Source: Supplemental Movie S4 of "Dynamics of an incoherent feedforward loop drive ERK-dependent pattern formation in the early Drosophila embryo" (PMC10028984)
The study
The authors use blue light to activate Ras/ERK signalling through OptoSOS in living embryos and follow transcription of the ERK target genes tll, hkb and byn.

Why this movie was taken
It varies the developmental time at which high-intensity light begins. Embryos carry OptoSOS, MCP-mCherry and MS2 loops in the endogenous tll or hkb gene; the ventral surface, away from the poles, is imaged. Two parts play in sequence, tll then hkb, introduced by title cards. Top row: light from nuclear cycle 13 (NC13); bottom row: light from the start of NC14. Left: raw grey images, where MCP bound to MS2 transcripts gives bright foci in nuclei, and membrane-localized OptoSOS appears in the same channel. Right: segmented nuclei, coloured teal (tll) or magenta (hkb) when a burst is detected in that frame, otherwise dark blue. Maximum projections of 1 µm slices, acquired every 30 s. Timer (mm:ss) counts from the start of NC14 and applies to each part. Scale bar 10 µm.

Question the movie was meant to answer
Does the developmental time at which light starts affect whether and when each gene is transcribed in NC14?

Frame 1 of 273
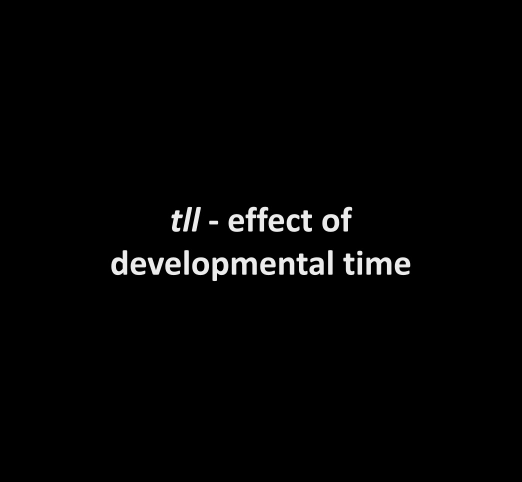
The system is the syncytial Drosophila embryo just before it cellularises, when thousands of nuclei share one cytoplasm beneath the surface and divide almost in synchrony. Normally the receptor Torso is activated only at the two poles. There, Ras/ERK signalling inactivates the repressor Capicua, which lets nuclei transcribe the terminal genes tll and hkb. Nuclei on the ventral surface away from the poles receive little of this signal, so both genes should normally be silent there.

OptoSOS bypasses Torso: blue light brings the SOS catalytic domain to the membrane, where it loads Ras with GTP and turns on ERK within minutes, as known from other work. MCP-mCherry binds the MS2 loops in nascent RNA, so each focus reports polymerases working on the tagged gene at that moment.

The experiment asks whether a nucleus responds differently when ERK starts in NC13 rather than at NC14 onset. The intervening mitosis should interrupt transcription, so a head start might survive as lost repression or inherited factors rather than continuous transcription. The earlier start also means a longer total exposure, so age and duration are not fully separated.

This frame is only the title card for tll; no embryo is visible, so its transcriptional state is still unknown.

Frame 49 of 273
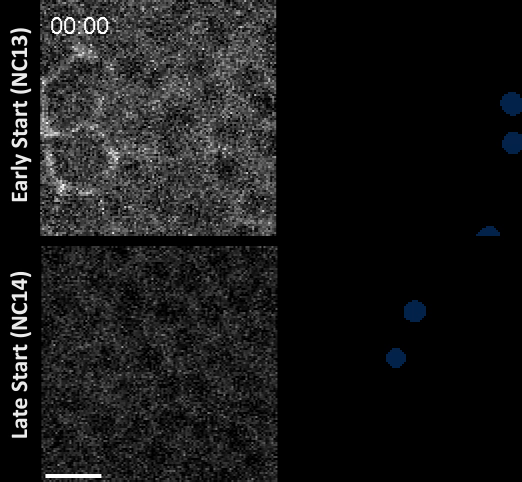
Both embryos are at the mitosis 13 to NC14 transition, and neither shows tll transcription: no discrete MS2 focus stands out, and every segmented nucleus is scored inactive. That is expected at this age, because mitosis clears polymerases from genes. Only two or three nuclei are segmented per embryo. Nuclei appear as dark areas within brighter cytoplasm, and few have yet re-formed clearly enough to show this, so the silence says little about repression.

In the early-light embryo, OptoSOS outlines two domains about 10 µm across. These are probably mitotic furrows, which separate neighbouring spindles in the syncytium and have not yet fully retracted. The membrane signal fits SOS having been recruited during NC13, giving Ras/ERK a head start. The late-light embryo shows only dim, diffuse signal, less than half as bright. That is expected if recruitment is just starting, but lower expression, absent furrows in the imaged slices, or the dip this signal shows around mitoses even in the study's continuously lit embryos could look the same. ERK activity itself is not measured here.

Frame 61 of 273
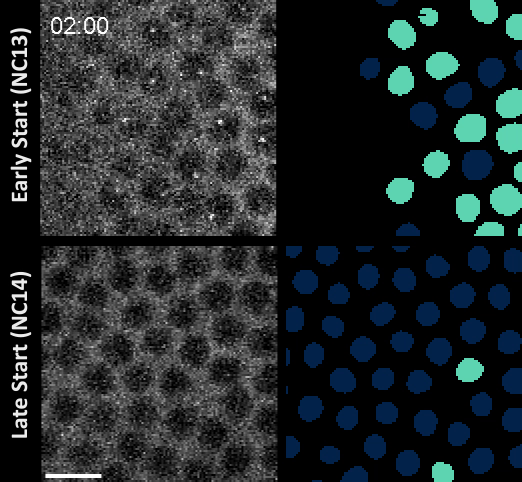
Nuclei in the early-light embryo switch on tll almost as soon as they re-form, while those in the late-light embryo stay nearly silent. By 2 minutes about two-thirds of the early embryo's segmented nuclei are scored active, with discrete MS2 foci in several, against two of about 45 in the late embryo, where no focus stands out clearly. Delayed nuclear re-formation cannot explain that silence, since the late nuclei are already well defined.

Probably, ERK activity in NC13 had already weakened Capicua repression, leaving tll ready to restart after mitosis; the late embryo must still activate ERK, relieve repression and make RNA. Capicua is not imaged here.

In the early embryo, the OptoSOS outlines vanish within about a minute, supporting retracting mitotic furrows. Nuclei become distinct progressively toward that side, consistent with a mitotic wave, though uneven focus could contribute. The late embryo's overall signal nearly doubles over these two minutes while the early embryo's stays flat. This may be SOS gathering at the surface once light begins, but recovery of the signal after mitosis could also produce it.

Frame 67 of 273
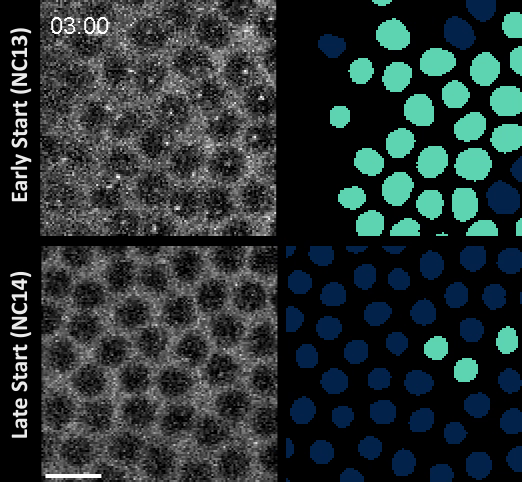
The early-light embryo is recruiting nearly all its nuclei into tll transcription: about 26 of 31 segmented nuclei are now scored active. At least five nuclei silent at 2 minutes turned on by 2:30, and most nuclei newly resolved on the less distinct side are active when first scored or within about 30 s. This fits each nucleus restarting tll soon after it re-forms, probably because relief of repression survived mitosis. At least one nucleus active until 2:30 is now off, suggesting that individual alleles still burst even with ERK on. Many scored nuclei show only weak foci, so brief losses could also be missed detections.

In the late-light embryo only three of about 45 nuclei are scored active. One stays on throughout, while others switch on or drop out, so activation is sporadic and still near the detection limit. Three minutes of light has evidently not produced a widespread tll response here; ERK activation and loss of Capicua repression are probably still under way.

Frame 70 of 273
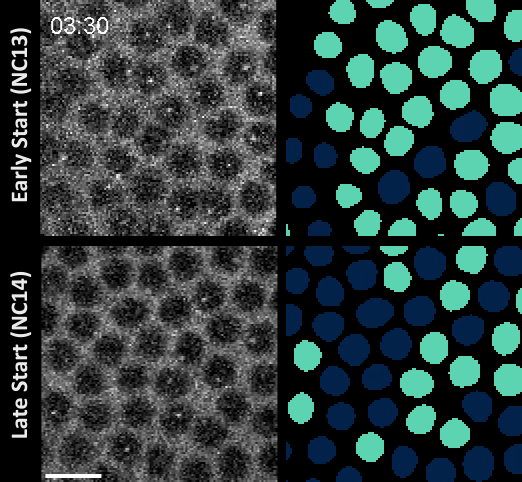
The late-light embryo now begins a widespread tll response: active nuclei rise from three to about 15 of 46 in 30 s. All three earlier responders stay on, and several recruits contain discrete MS2 foci. Responders are scattered among silent neighbours, suggesting that each nucleus crosses the activation threshold independently, with no obvious wave. A lag of about 3.5 minutes from light onset probably covers ERK activation, loss of Capicua repression, polymerase loading and synthesis of enough loops to detect. NC14 light is therefore late for tll, but not too late.

The early-light embryo remains ahead, with about 30 of 41 nuclei active. Roughly four nuclei shut off while four others turned on, so the tagged alleles appear to burst on and off, although weak foci may be missed. About six newly resolved nuclei on the less distinct side are silent, weakening my earlier suggestion that nuclei restart tll almost immediately after re-forming; these may need another minute, or their foci may be out of focus.

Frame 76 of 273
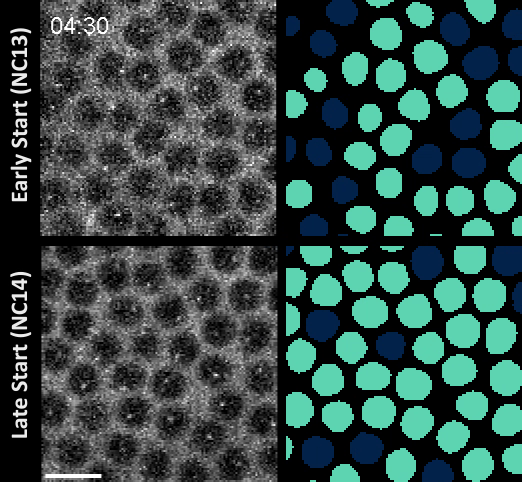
The late-light embryo completes most of its tll response within about a minute: active nuclei double to roughly 30 of 46 by 4:00, then reach about 37 by 4:30, many with clear MS2 foci. Recruits fill in among the existing responders, nearly all of which stay on. Such synchrony fits ERK having been activated in every nucleus, with small differences in repressor loss or polymerase loading setting each one's delay. NC14 light therefore delays tll by roughly two minutes but does not prevent it.

The early-light embryo has lost its lead in active fraction, rising slightly by 4:00 and then falling to about 26 of 41. Several newly silent nuclei lie on the side that resolved first, and at least two switched on at 4:00 and off by 4:30. That looks like bursting under continued light, although this embryo's weaker, noisier foci make missed detections likely. One time point does not show that longer ERK exposure shuts tll down.

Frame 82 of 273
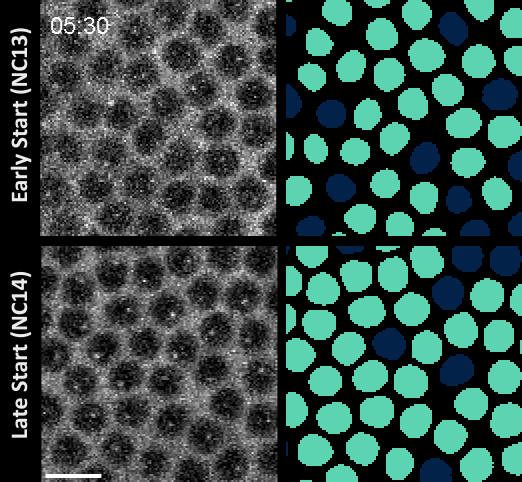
Both embryos now sit near a plateau of tll transcription, which nuclei maintain despite individual switching. In the late-light embryo, active nuclei level off at about 38 of 46. Most of the nuclei silent at 4:30 have since been scored active, while others, active through 5:00, drop out by 5:30. One even goes silent for a single time point and returns. In the early-light embryo, about 33 of 41 are active at 5:00 and 30 at 5:30, so the dip at 4:30 was not the start of a shutdown. Three nuclei there stay silent throughout this minute.

My earlier reading of brief losses as bursting should be softened: polymerases already on a gene usually take tens of seconds or more to clear, so 30-second blinks may often be foci slipping below detection, especially in the early embryo, where they are faint. Losses lasting several frames would be better evidence. By now, the head start confers no visible advantage in active fraction; its effect on tll is mainly earlier onset.

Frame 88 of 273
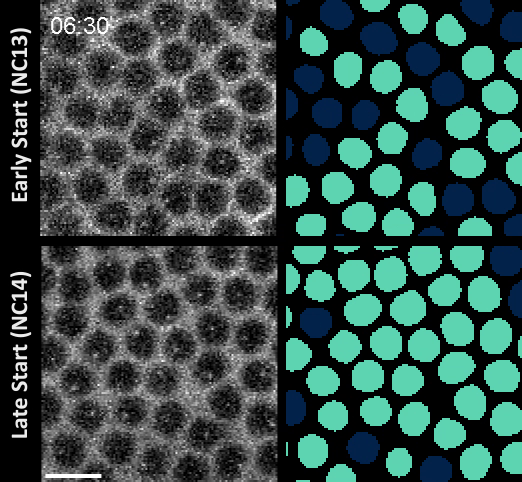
The two embryos' tll activity now diverges: the late-light embryo sustains its response, while the early-light embryo loses part of its own. In the late embryo about 40 of 46 nuclei are scored active. Three silent neighbours away from the edge have joined, while a few others dropped out, though many foci look fainter than at 5:30. In the early embryo active nuclei fall from 30 to about 18 of 40 by 6:00, then recover only to about 24 of 43.

Several early-embryo nuclei lost activity by 6:00 and stay off at 6:30, better evidence for real pauses than single blinks; others return within 30 s. Possible causes are tll repression by accumulating ERK-induced factors, or an earlier end to its transcription window. OptoSOS outlines strengthen between nuclei on one side, probably from forming cellularisation furrows, but an accompanying focus shift could hide weak foci. My earlier plateau was therefore premature for the early embryo.

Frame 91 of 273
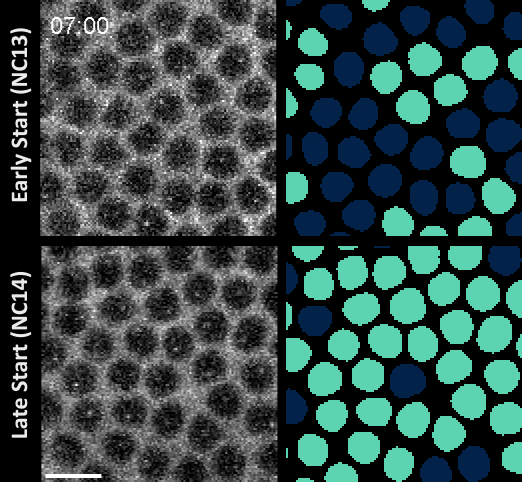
The early-light embryo keeps losing tll activity as its nuclei cycle on and off, and switch-offs now outnumber switch-ons about two to one. Roughly 14 nuclei fall silent and seven become active, leaving about 17 of 44 on, down from 24. About 11 nuclei stay silent across both time points, including three neighbours off since 6:30 or before. Few foci stand out in the raw image, although one responder has a bright one, so the reporter still works there.

The late-light embryo holds at about 39 of 47, with only a few nuclei exchanging states. Falling tll output after earlier ERK is therefore not shared by nuclei of the same age, which favours accumulated repression or a shifted response window over an age-dependent stop. Different brightness or focus between the embryos could still contribute, particularly as many early-embryo nuclei fall silent together.

The early embryo's OptoSOS outlines stay as strong as at 6:30, so SOS remains at the membrane while tll activity falls, and forming cellularisation furrows remain a reasonable reading of them.

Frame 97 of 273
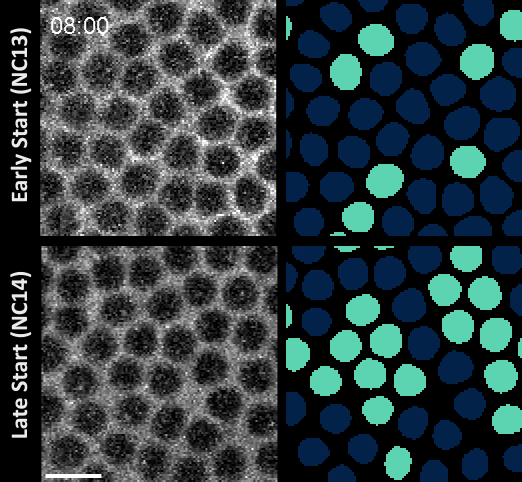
The late-light embryo now starts losing tll transcription too, about 90 s after the early-light embryo began its decline. Active nuclei drop from about 39 to 30 by 7:30 and 20 by 8:00, out of 42–47. A cluster of four neighbours that falls silent at 7:30 stays off, suggesting real shutdown, although one nucleus elsewhere blinks off and returns.

The early embryo falls further, from about 17 active nuclei to 12 and then 9 of 44. About five of its roughly 30 silent nuclei still switch on in the last 30 s, so quiet alleles can restart.

This corrects my earlier contrast: the late response was not sustained, so an age-dependent stop remains possible. The similar lags in onset and decline probably reflect a response of limited duration, through accumulating repressors or ERK desensitisation. Declining MCP signal could also hide weak foci.

OptoSOS outlines strengthen further around early-embryo nuclei, supporting the cellularisation-furrow interpretation and arguing against loss of SOS recruitment there.

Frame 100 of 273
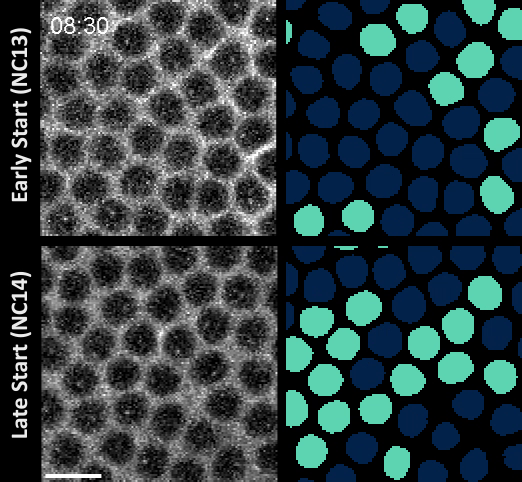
The decline in tll transcription pauses, and many nuclei exchange states. In the early-light embryo, about six nuclei become active and four fall silent, leaving about 11 of 44 on. In the late-light embryo, eight switch off and six switch on, leaving about 18 of 47, and the new responders include three neighbours silent at 8:00. Many quiet nuclei therefore seem to be in reversible pauses rather than permanent repression. Fewer or weaker bursts, probably from partial repression or weaker ERK drive, would fit low but continuing activity.

OptoSOS forms continuous lines between some early-embryo nuclei, and a short segment appears in the late embryo, consistent with growing cellularisation furrows and arguing against lost SOS recruitment. Five of the six early-embryo activations lie on the side with the strongest outlines. Local focus could explain both, or membrane signal may be miscounted as foci, so a regional ERK difference remains a guess.

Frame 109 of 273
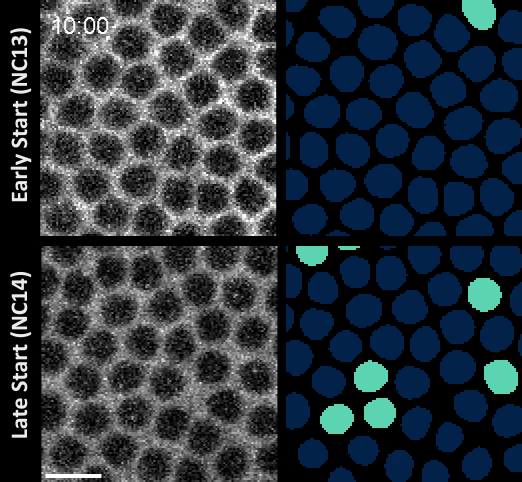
Both embryos resume shutting down tll, so the pause at 8:30 was brief. In the early-light embryo, active nuclei fall from about 11 to five at 9:00 and only one by 10:00. That last nucleus had been silent for two time points, so even now an allele can restart. The late-light embryo drops more gradually, from about 18 to 16, 12 and then seven. Five neighbours fall silent together at 9:30 and stay off, while three nuclei remain active throughout.

The late embryo still trails, by between one and two minutes, close to its delay at onset. This supports a tll response of limited duration, probably ended by accumulating repressors or weakening ERK signalling, though both embryos approaching silence near 10 minutes also leaves room for an age-dependent stop.

OptoSOS still outlines early-embryo nuclei as they go silent, so membrane recruitment alone does not sustain tll. Nearly all activity on the strongly outlined side vanished by 9:00, weakening my regional-ERK guess. The late embryo's short segment also faded, so it was poor evidence for furrow growth.

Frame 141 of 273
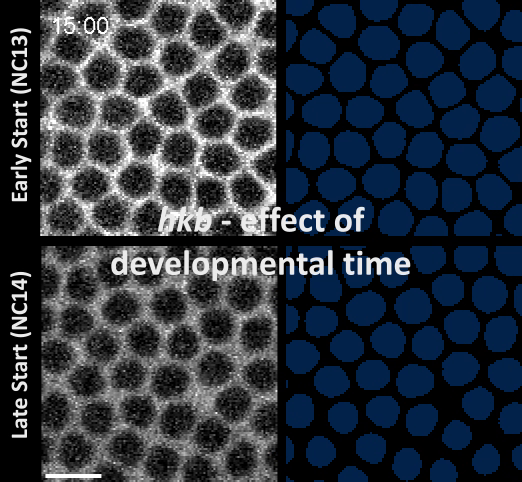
Both embryos now finish their tll response and stay silent despite a last flicker: about four early-light nuclei and eight late-light nuclei are active at 10:30. The early embryo is scored fully silent by 11:30. The late embryo has two active nuclei then, a single persistent one through 13:00 and none by 13:30, and no nucleus in either restarts through 15:00. Sustained, population-wide silence is stronger evidence for shutdown than the earlier pauses, although weak foci could be missed.

The late embryo's last nucleus stops two minutes after the early embryo falls silent, but most of its nuclei trail by less. This favours a response of limited duration, probably closed by accumulating repressors or ERK desensitisation, but one embryo per condition cannot rule out an age-dependent stop.

OptoSOS outlines brighten into a nearly complete mesh around early-embryo nuclei, consistent with cellularisation furrows and retained SOS at the membrane. The late embryo's remain dim, probably through lower expression or a different focal depth.

For tll, NC14 light shifts the response later without preventing it; the hkb title now introduces the comparison.

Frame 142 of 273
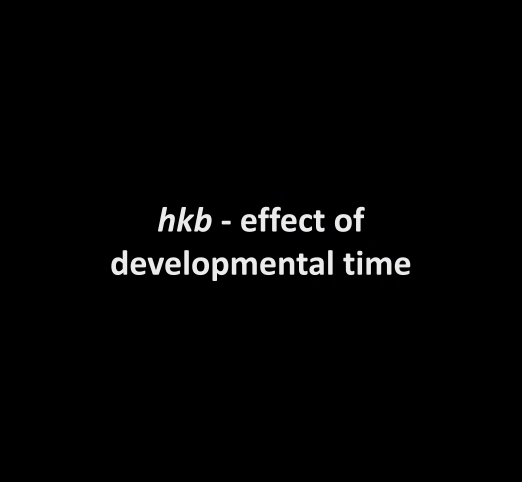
No embryo is visible here, so nothing new is learned about transcription; the movie now turns to hkb, in separate embryos carrying the MS2 loops in that gene.

hkb is a useful comparison because it too is derepressed when ERK inactivates Capicua, but at the normal poles its domain is narrower than that of tll, usually taken to mean that it needs stronger or longer signalling. In the tll embryos, NC14 light gave a response of similar breadth, shifted about two minutes later. If hkb simply reads out the same ERK signal and loss of repression, it should also shift later without being lost. If it needs longer ERK exposure, or nuclei can respond only during a limited developmental window, the late start could leave it weak or silent.

Comparing when hkb shuts off could also help separate a shared cause, such as ERK desensitisation, from repressors specific to tll, though differences between embryos will limit this.

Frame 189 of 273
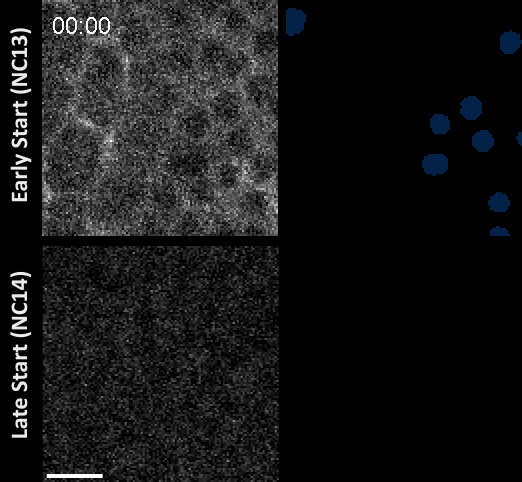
In the early-light hkb embryo, nuclei are re-forming after mitosis 13 and none is yet transcribing hkb: all nine segmented nuclei are scored inactive, and no convincing MS2 focus stands out. Mitosis alone could explain this silence, and tll embryos were also silent at this stage, so it says nothing yet about hkb's sensitivity to ERK.

Most of these nuclei are small, about 4 µm across, and cluster on one side of the field. Opposite them, OptoSOS still marks short stretches of membrane around domains about 10 µm wide, probably retracting mitotic furrows. This fits a mitotic wave that has passed the nuclear side first, and shows SOS at the membrane from NC13 light.

The late-light embryo shows only dim, uniform signal, with no nuclei recognised. It may still be in mitosis, with SOS recruitment only starting, but low expression or focus could also contribute. Its hkb state is unmeasured, and if the signal stays this dim, later silence will need caution.

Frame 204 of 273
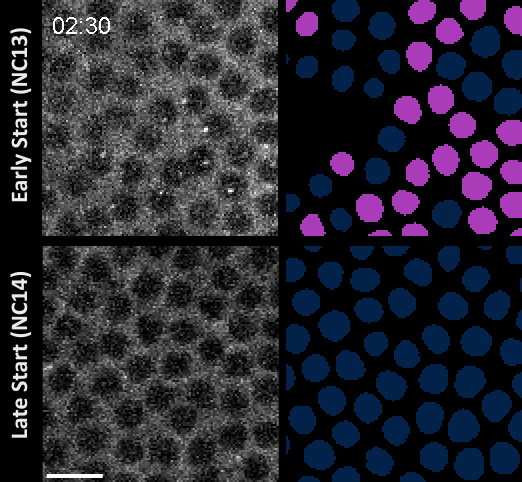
Early-light nuclei recruit hkb progressively as they re-form: active nuclei rise from two at 1:00 to nine, 14 and then about 25 of 44 by 2:30, with bright MS2 foci in several. Like tll, hkb can therefore restart within minutes of mitosis after NC13 light, probably because ERK had already weakened Capicua repression. Its spread is patchier than that of tll, which reached about 26 of 31 nuclei by 3:00. Five well-resolved neighbours remain silent although their side re-formed early, so re-formation alone does not set the timing; a higher ERK requirement is possible, but so are missed foci.

The late-light embryo shows no clear focus in its grey image, where nuclei are now outlined. Its activity masks, one active at 2:00 and none of about 45 at 2:30, do not line up with those nuclei and may come from another field or embryo, so that single call cannot be tied to a nucleus seen here. Because late tll also took about 3.5 minutes to respond broadly, this silence cannot yet distinguish delayed from absent hkb.

OptoSOS furrow outlines disappear from the early embryo as nuclei emerge there, supporting retraction behind a mitotic wave.

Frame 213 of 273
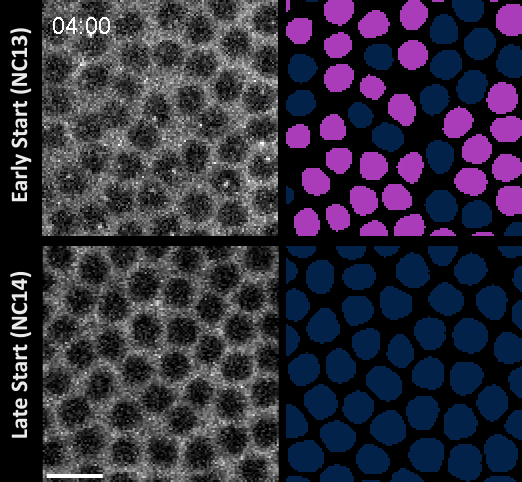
The two genes now diverge in their response to late light: no nucleus in the late-light embryo is scored active for hkb from 2:30 through 4:00, and no clear focus appears in its grey image either. That agreement matters because the masks do not line up with the imaged nuclei. About 30 of 46 late-light nuclei were already active for tll by then, so hkb silence now exceeds the tll delay. Its nuclei are well resolved, so late re-formation is not the cause. hkb probably needs longer or stronger ERK, or its response window is closing. Weaker OptoSOS expression is less likely, since this embryo's overall signal has more than doubled and is now nearly as bright as the late tll embryo's, unless display scaling hides a difference.

Early-light nuclei keep hkb on with steady turnover: about 25 are active at 3:00 and 3:30, then about 31 of 48 at 4:00. Most of the gain comes from nuclei that re-formed later, while several on the first-resolved side fall silent, consistent with each nucleus following its own post-mitotic clock.

Two of the neighbours silent at 2:30 switched on by 3:00, and one of these went off and on again, although faint foci make such blinks uncertain.

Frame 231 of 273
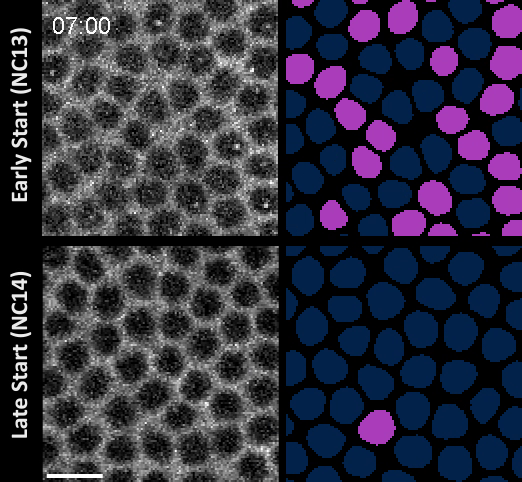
Late-start nuclei still mount no hkb response after seven minutes of light. One partly visible edge nucleus is scored active only at 6:00, and one of about 45 at 7:00, but these masks do not line up with the grey image, where no prominent focus appears; they may be rare bursts in another field or false calls. Late-start tll had about 39 of 47 nuclei active at this age, so a simple delay of the tll kind no longer explains hkb. A closed window of competence or a need for longer ERK input is likelier, although weaker OptoSOS activity in this embryo is not excluded.

Early-start nuclei keep hkb on through turnover: active nuclei drop from about 31 to 21 by 4:30, then fluctuate between about 20 and 26 through 7:00. Several neighbours silenced together at 4:30 restart by 5:30–6:00. One nucleus silent until 4:30 stays on from 5:00, and a neighbour silent since 4:00 joins only at 7:00, so nuclei restart independently.

The rise at 4:00 was transient, weakening my post-mitotic-clock explanation.

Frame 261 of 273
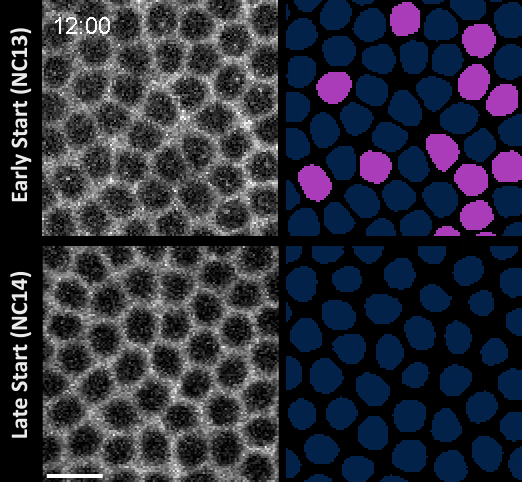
Early-start nuclei keep transcribing hkb well beyond tll's cutoff, though fewer do so at once. Active nuclei fall from about 22 at 7:00 to 14–15 by 8:00–8:30, partly recover to 15–19 between 9:30 and 11:00, then drop to about 12 of 50 by 12:00. Some silenced nuclei restart, while three neighbours are on at every time point sampled from 9:30 to 12:00. Responders concentrate on that side, which suggests regional differences in ERK or repressor levels, but uneven focus could do the same.

Early-start tll was down to one nucleus by 10:00 and silent by 11:30, so persistent hkb argues against a general loss of ERK drive or of transcription. Tll-specific repression is likelier, though these are different embryos.

In the late-start panel, the nucleus scored at 7:00 stays on at 7:30 and an edge nucleus briefly joins it, but no matching focus can be found in the grey image, with which the masks do not line up. All are scored silent from 8:00 onward, so longer exposure within NC14 has not rescued hkb. That favours a closed competence window over simple lag, unless OptoSOS is less active here.

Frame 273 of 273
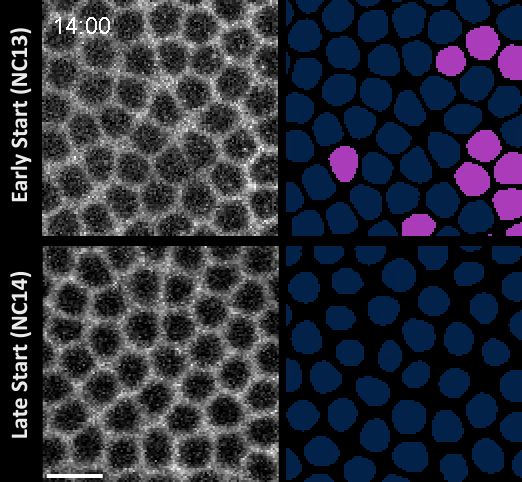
Early-start nuclei keep hkb on at a low, slowly falling level, while late-start nuclei stay completely silent to the end, in the grey image as well as in the masks. Active early nuclei go from about 13 at 12:00, counting edge fragments, to 10–12 over the next 90 s and about nine of 50 at 14:00. One nucleus remains on throughout, and another restarts after a minute off, so hkb is still bursting after tll had stopped in both tll embryos. By 14:00 most responders lie on the same side, but their foci are faint and OptoSOS outlines are strong there, so some may be false calls.

The late-start embryo has now had 14 minutes of light, probably approaching the NC13 head start, without a sustained response. Its overall signal is about as bright as that of the late-start tll embryo, which responded, so low OptoSOS expression is a weak explanation.

Light at NC14 thus delays tll but almost abolishes hkb. A competence window for hkb that closes early in NC14 is the likeliest explanation, though one embryo per condition cannot prove it.

